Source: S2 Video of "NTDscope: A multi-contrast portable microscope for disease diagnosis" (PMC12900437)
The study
The authors present a portable microscope built from mobile-phone camera parts, with a reversed-lens optical system of about 1x magnification, and test it on parasites in blood, urine and stool and on molecular assays.

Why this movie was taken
It is part of the tests of the device on unstained liquid samples from infected hosts. Blood from a cat infected with live Brugia malayi microfilariae (larval stage of a filarial worm) was left overnight to separate; 43.2 µl of the supernatant (plasma) was pipetted into a flat rectangular capillary, channel 200 µm deep and 4 mm wide, and filmed on the NTDscope. The caption says that multiple microfilariae are in the sample. No stain or fluorescent marker is described, so the green colour is not a stated label. The illumination mode of this video is not stated. Single panel; scale bar 100 µm, printed at top left. Frame interval and real duration are not stated, and no clock is printed.

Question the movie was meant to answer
Can individual microfilariae be seen in unstained plasma with this device, and what, if anything, do they do over time?

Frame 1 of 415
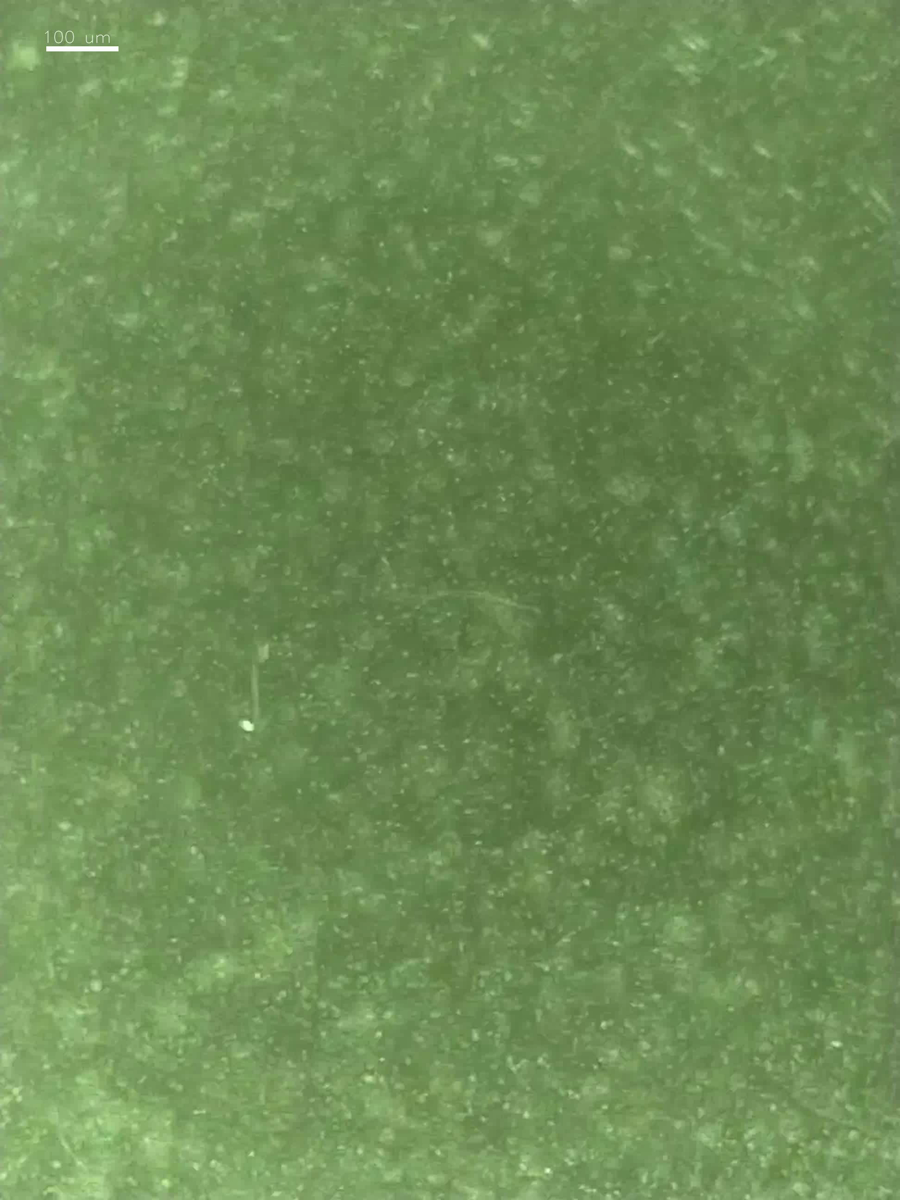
Brugia malayi microfilariae are the first-stage larvae that adult female worms in the lymphatics release into the blood, where a mosquito can pick them up. Each is a slender, sheathed worm, known from other work to be roughly 200 µm long and only 5-7 µm wide. Longitudinal body-wall muscles, contracting on alternating sides against a pressurised body and flexible cuticle, bend it into waves. A living larva should therefore lash and coil, while drifting debris should keep its shape. Here the larvae lie in cat plasma after most blood cells have settled overnight, in a channel 200 µm deep, so they can swim in and out of focus. The film tests whether shape and motility alone reveal them without stain.

At the start, plasma is crowded with fine bright specks, probably platelets, residual blood cells and lipid particles, which scatter light. Near the centre, one faint, gently arched thread spans about 170 µm, matching the size of a microfilaria; its ends fade, so part may lie out of focus. A straighter rod of about 100 µm, beside a very bright particle, is ambiguous: a partly visible larva or a fibre. A single frame cannot show whether either is alive; bending in later frames would.

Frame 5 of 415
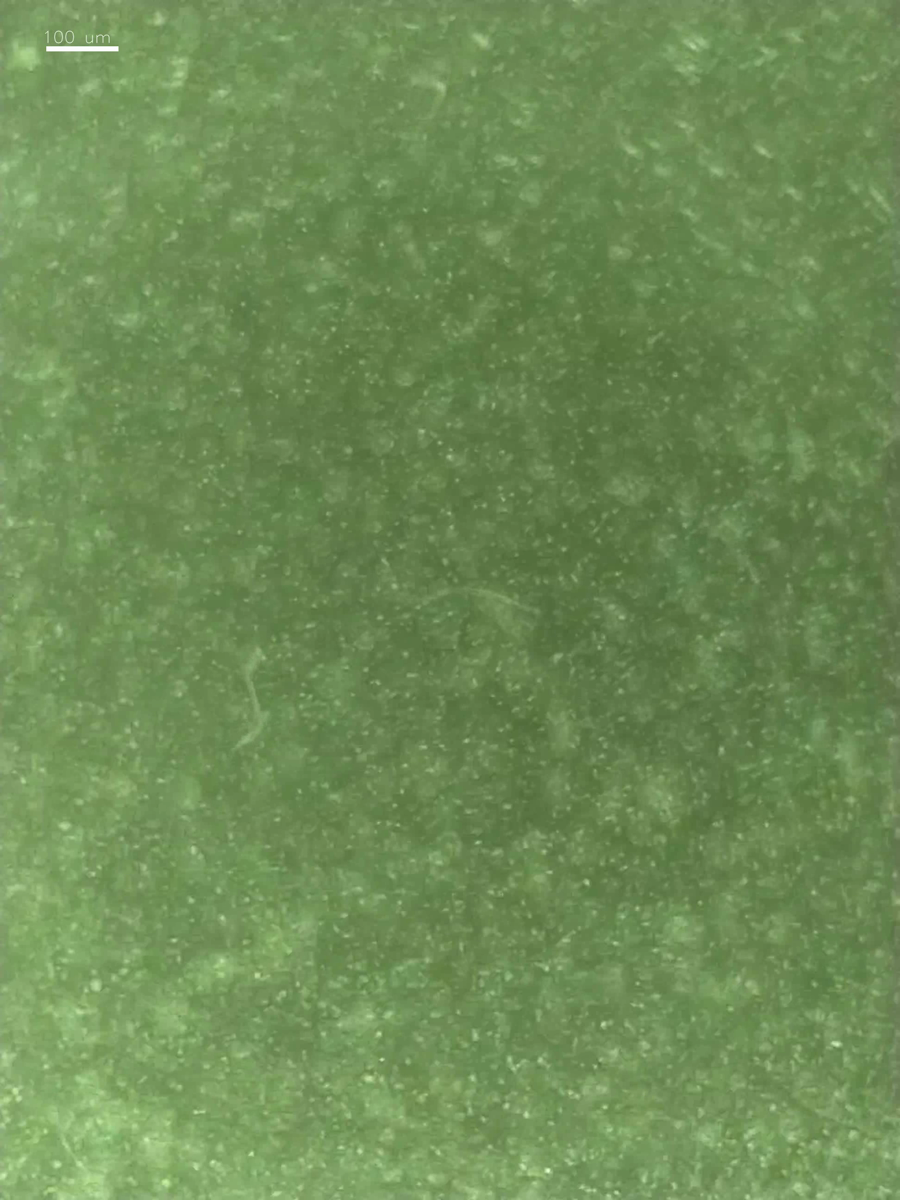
The ambiguous rod is a living microfilaria: within four frames its straight body bends into a shallow S, with two bends facing opposite ways, while the specks around it hardly move. Flow or settling would carry worm and specks together, so the larva's own muscles are probably contracting on opposite sides at different points along its body.

The very bright "particle" in my first note was probably part of the worm. It dims and elongates by the second frame, and by the third a slanting end segment lies in its place. That end was probably tilted toward the lens, scattering strongly, and then swung flatter. About 150 µm of body is now traceable, closer to full length.

The central thread arches slightly more and its fainter arm shortens, consistent with a second larva flexing partly out of focus, though the change is small. A faint hooked streak now visible far from both could be a third, but needs later frames.

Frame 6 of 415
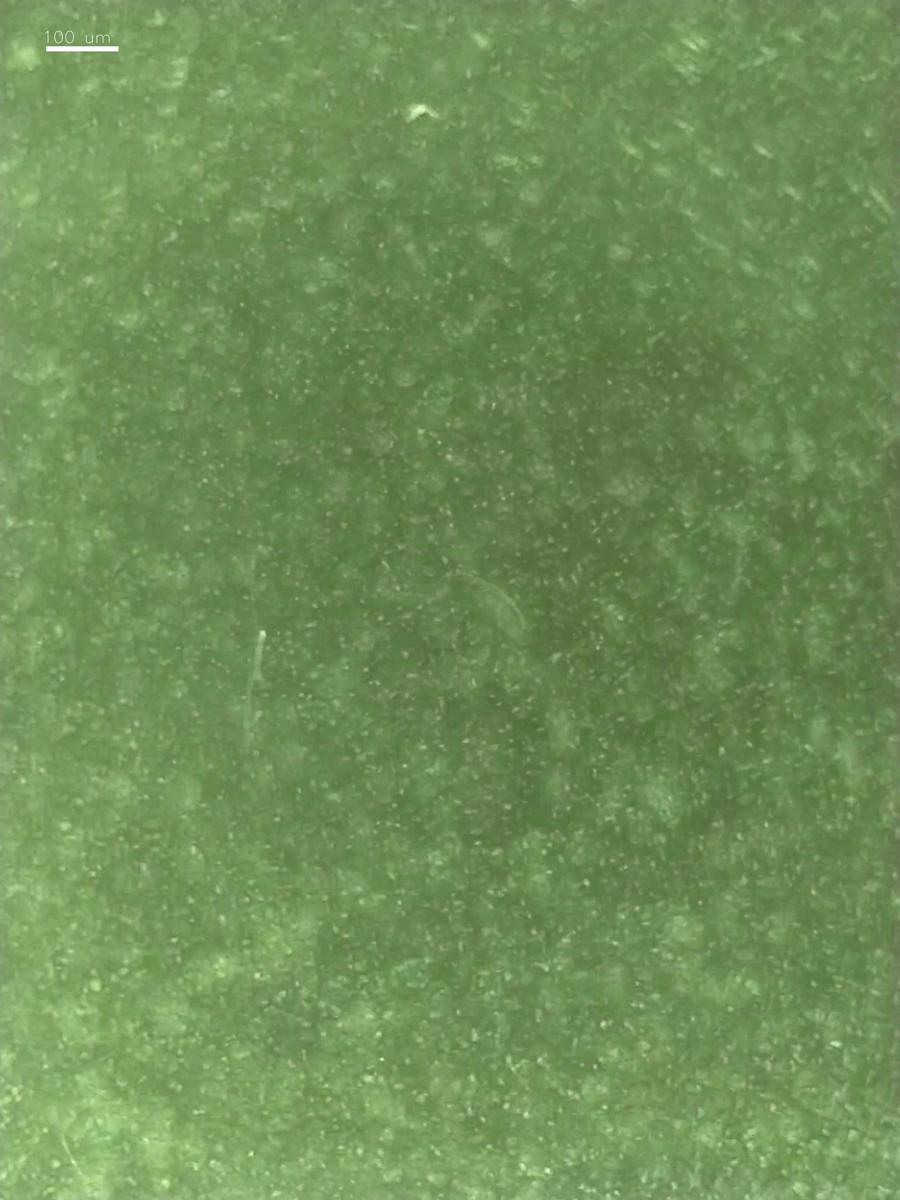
The first larva releases its bends within a single frame: the shallow S has opened into a nearly straight rod about 140 µm long, with a compact bright tip at one end. The muscles that held the two opposing bends have probably relaxed, while elastic recoil or the muscles on the other side straightened the body. The bright tip recalls the one in the first frame, although it now lies at the opposite end, so either end can swing toward the lens as the worm lashes.

The central thread now changes clearly: one arm of its arch has nearly vanished and a steeper curve of about 100 µm remains. A second larva flexing partly out of focus explains this better than a fibre would. The faint hooked streak has become a brilliant kinked segment about 40 µm across, slightly displaced, so it is probably a third larva seen partly end-on. On the far side of the central thread, another faint, steep thread has become easier to trace and may be a fourth. The surrounding specks hardly shift, which argues against bulk flow. The larvae lash without obvious net travel so far.

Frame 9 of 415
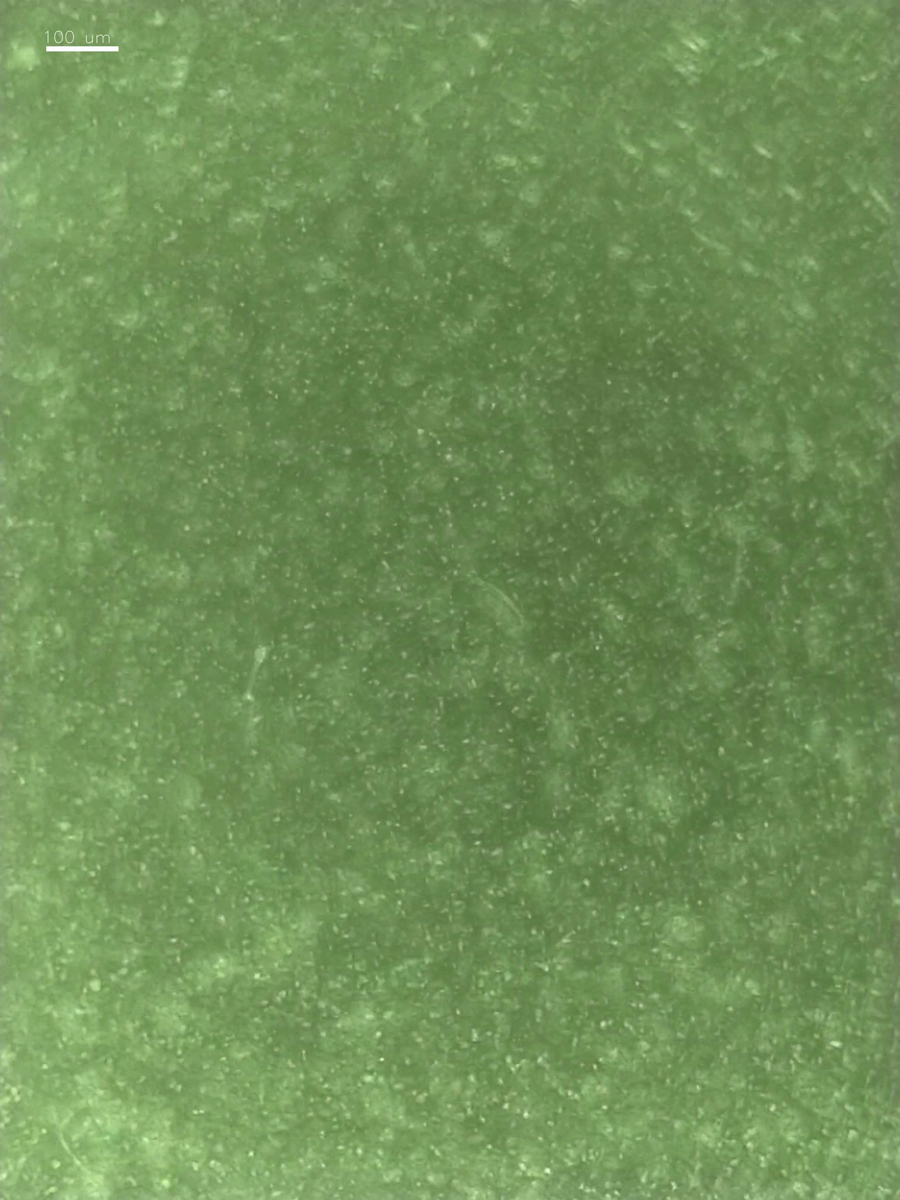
The first larva is folding its body out of the focal plane, so its lashing is three-dimensional. Its bright tip draws about 25 µm toward the opposite end. The nearly straight rod then kinks, and by now only about 60 µm is sharp, between two bright points, with a faint stretch continuing beyond. A worm cannot shorten this much so quickly by contracting, so bending in depth is the likelier cause. The bright points are probably places where the body turns toward the lens.

The third larva loses its brilliant kink over these three frames: two smaller bright points remain at frame 7, then a faint slanting streak of about 80 µm, as expected if a steeply tilted segment swung flatter or left focus. The central thread barely changes here, so my case for its active flexing is weaker: it may be a larva pausing between strokes or something inert. The specks stay nearly in place, so flow does not explain the two larvae's changes.

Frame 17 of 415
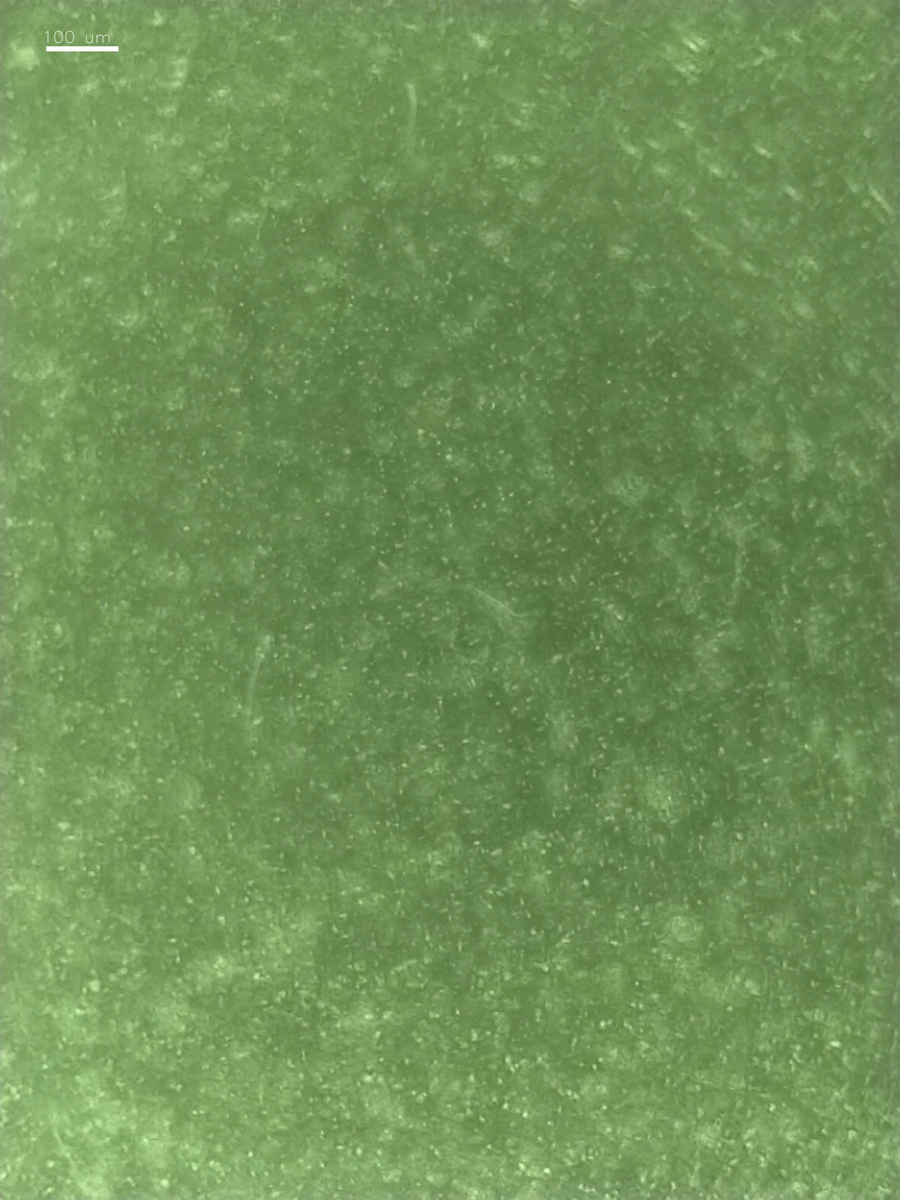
The central thread is flexing actively, so it is probably a second living larva and my "something inert" alternative weakens. Its steep curve tips into a flatter arch by frame 13, then swings partway back as a faint second arm reappears. By now roughly 200 µm is traceable, close to full length, as expected if the missing arm had only left focus.

The first larva draws its two bright points closer until frame 13, then opens within two frames into a smooth, shallow arc that persists. About 110 µm is now sharp, against 60 µm before. This rapid recovery supports folding in depth rather than shortening: the body muscles probably released the fold and the pressurised body helped straighten it.

Far from both, the third larva keeps working in the same place. Its faint streak brightens into a short hook by frames 11-15, then straightens into a slender rod of about 90 µm, so it too folds and releases and is very likely alive. The steep thread beyond the central larva barely changes. The neighbouring specks hardly move, so bending still dominates over net travel.

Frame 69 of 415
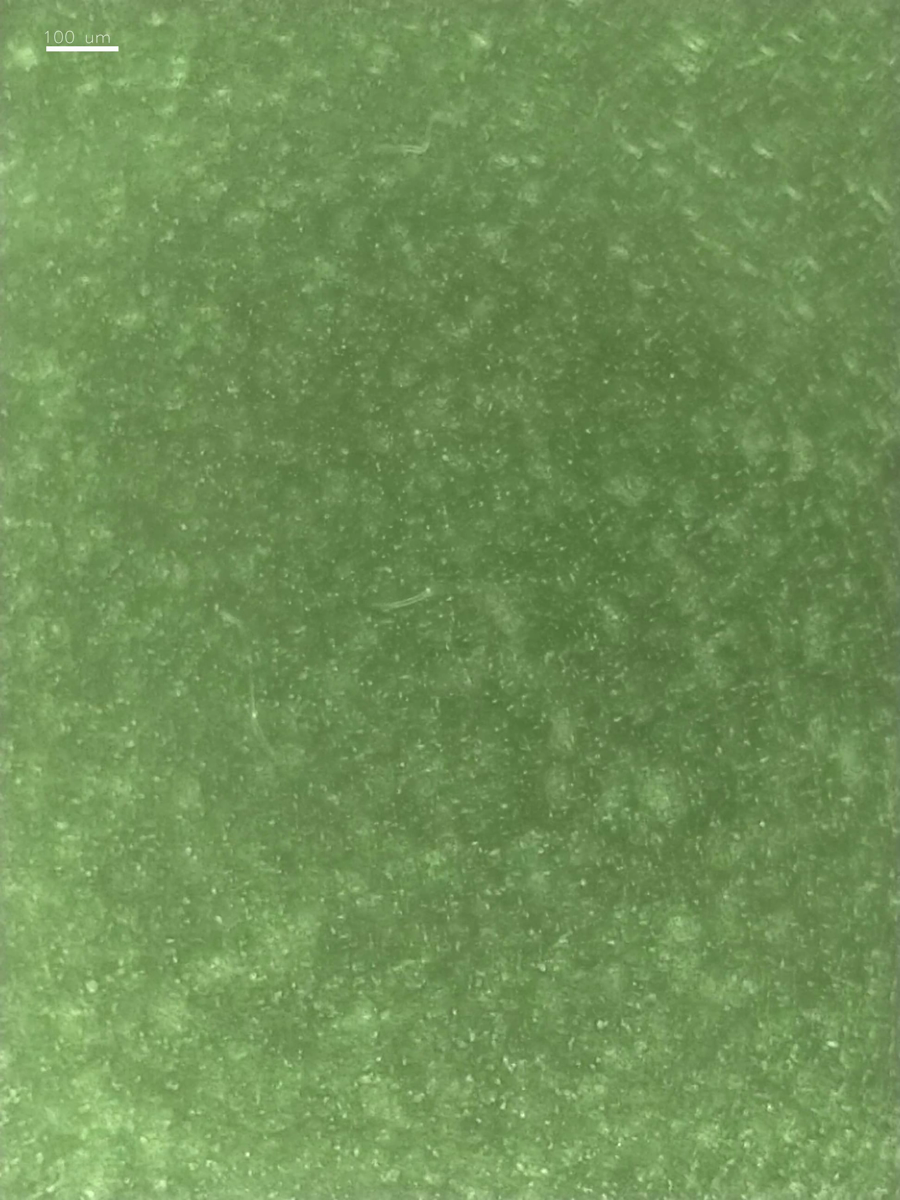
The larvae keep lashing in three dimensions, and a fourth is now clearly active. The thin steep thread beyond the central larva hooks at frame 22, straightens by frame 28, bends through a shallow S by frame 46 and then fades, so muscle, not drift, is reshaping it until it leaves focus.

The central larva extends to roughly 200 µm or more around frame 28. Its old arch then fades as about 180 µm of nearly straight body comes into focus by frame 52. This draws in to about 65 µm between two bright ends, then one. The new stretch overlaps the span seen at frame 28, so tilting has probably exposed another part of a worm that moved little. A hazy patch stays behind, so part of what I read as its arm may be background.

The first larva loops, reappears as an arc, and folds into a V with a brilliant corner by frame 43 and a compact zigzag soon after. It then opens to a shallow S about 200 µm long, confirming that it never truly shortened. The third, distant larva hooks, arches and becomes an S. At the field's corner another bright, reshaping segment is probably a fifth larva. The specks creep together by only about 4 µm.

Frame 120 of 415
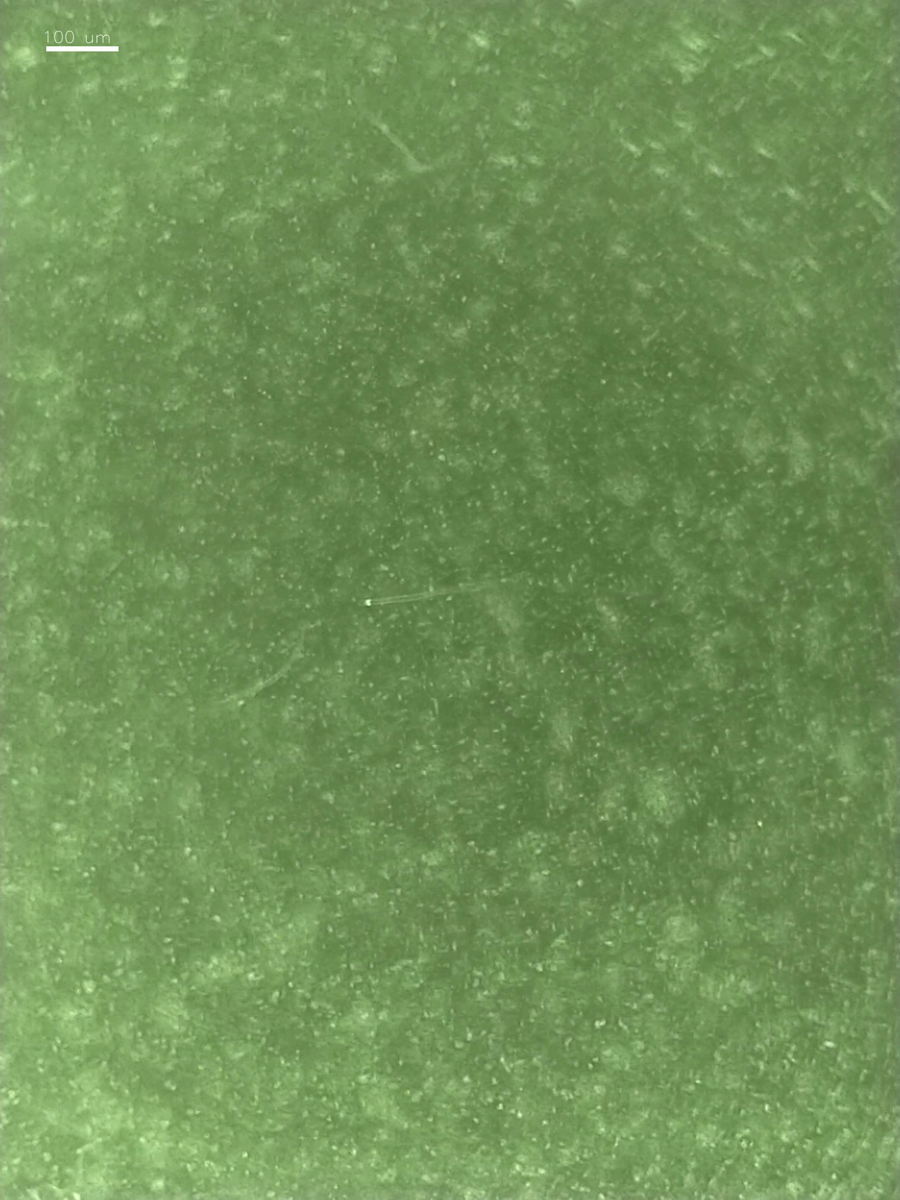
The larvae keep lashing in place, and the central one shows that it has barely travelled. Its body lengthens in view, collapses by frame 86 to a bright point, then shows mostly as paired points until frame 111, opening briefly near frame 101. By now it lies nearly straight, about 200 µm long, reaching back beside the hazy patch where its old arch lay. Folding and tilting probably exposed different stretches of one worm.

The distant larva goes from an S to three brilliant spots at frame 86, then one spot, an S, a hook and now a V. Several tightly stacked bends facing the lens would explain the spots.

The first larva fades, curls into a faint loop, then swings into a slanting line that changes little from frame 103, so its muscles may be pausing or holding a posture. The fourth larva, beyond the central one, swings a bright point with a faint tail into focus at frames 86-89, and a row of bright beads at frame 117, so it was out of focus rather than still. At the field's corner, the fifth body keeps coiling and uncoiling. The specks creep by only about 4 µm, far too little to bend the worms, so undulation here yields little net progress.

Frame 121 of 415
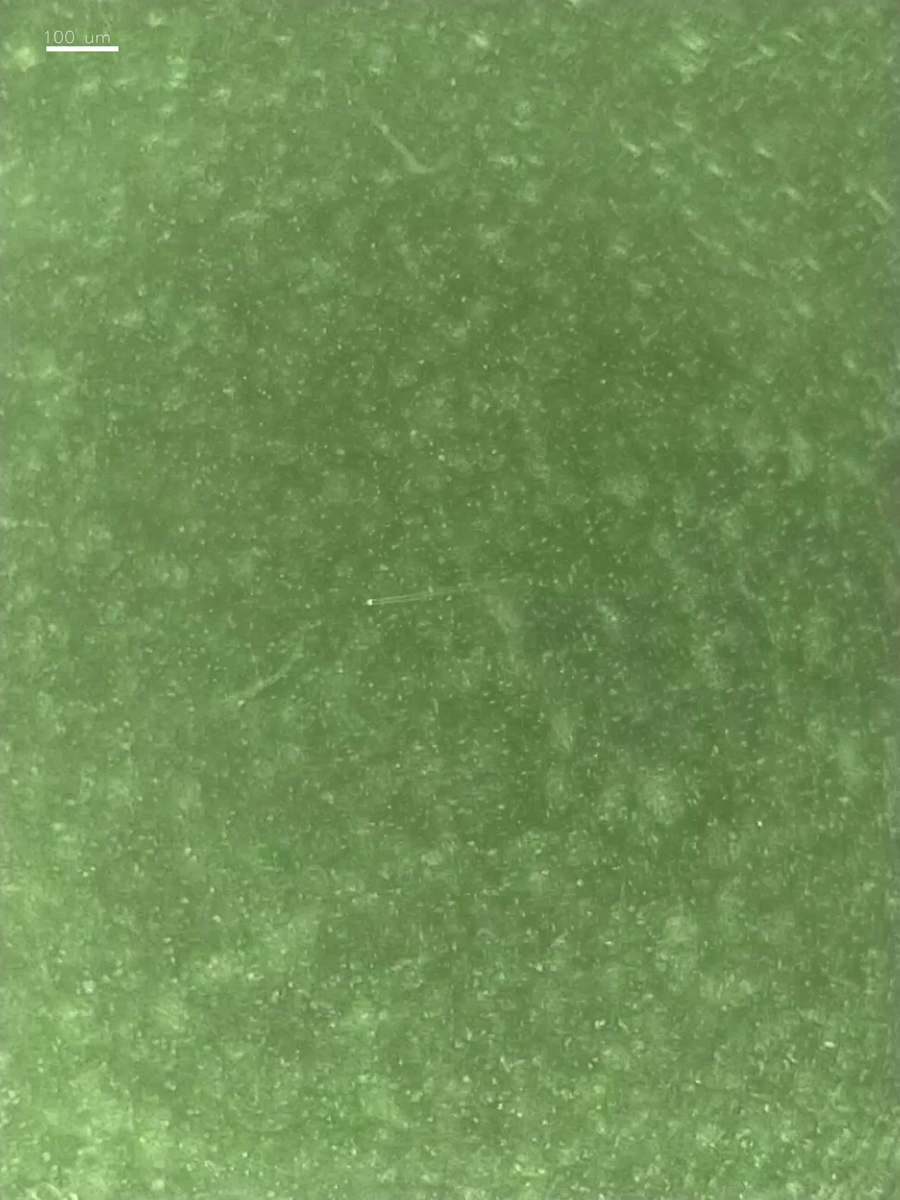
The larvae hold their postures over this single frame, so no new stroke is visible. The central larva stays almost straight, with its bright end in the same place, and the first larva keeps its slanting line, only slightly fainter. Both pose steadily while other frame pairs caught whole bends being released, which suggests that lashing comes in bouts, with muscle tone briefly balanced on opposite sides between strokes. One frame is too short to show that the worms have stopped. The distant larva keeps its V, and the slight dimming of its second arm is too small to call a movement.

The stillness makes the central larva's outline readable: behind the bright end run two fine lines roughly 5-6 µm apart, matching a microfilaria's known width. They are probably the two edges of its body or sheath scattering light, although a tight hairpin fold would look similar.

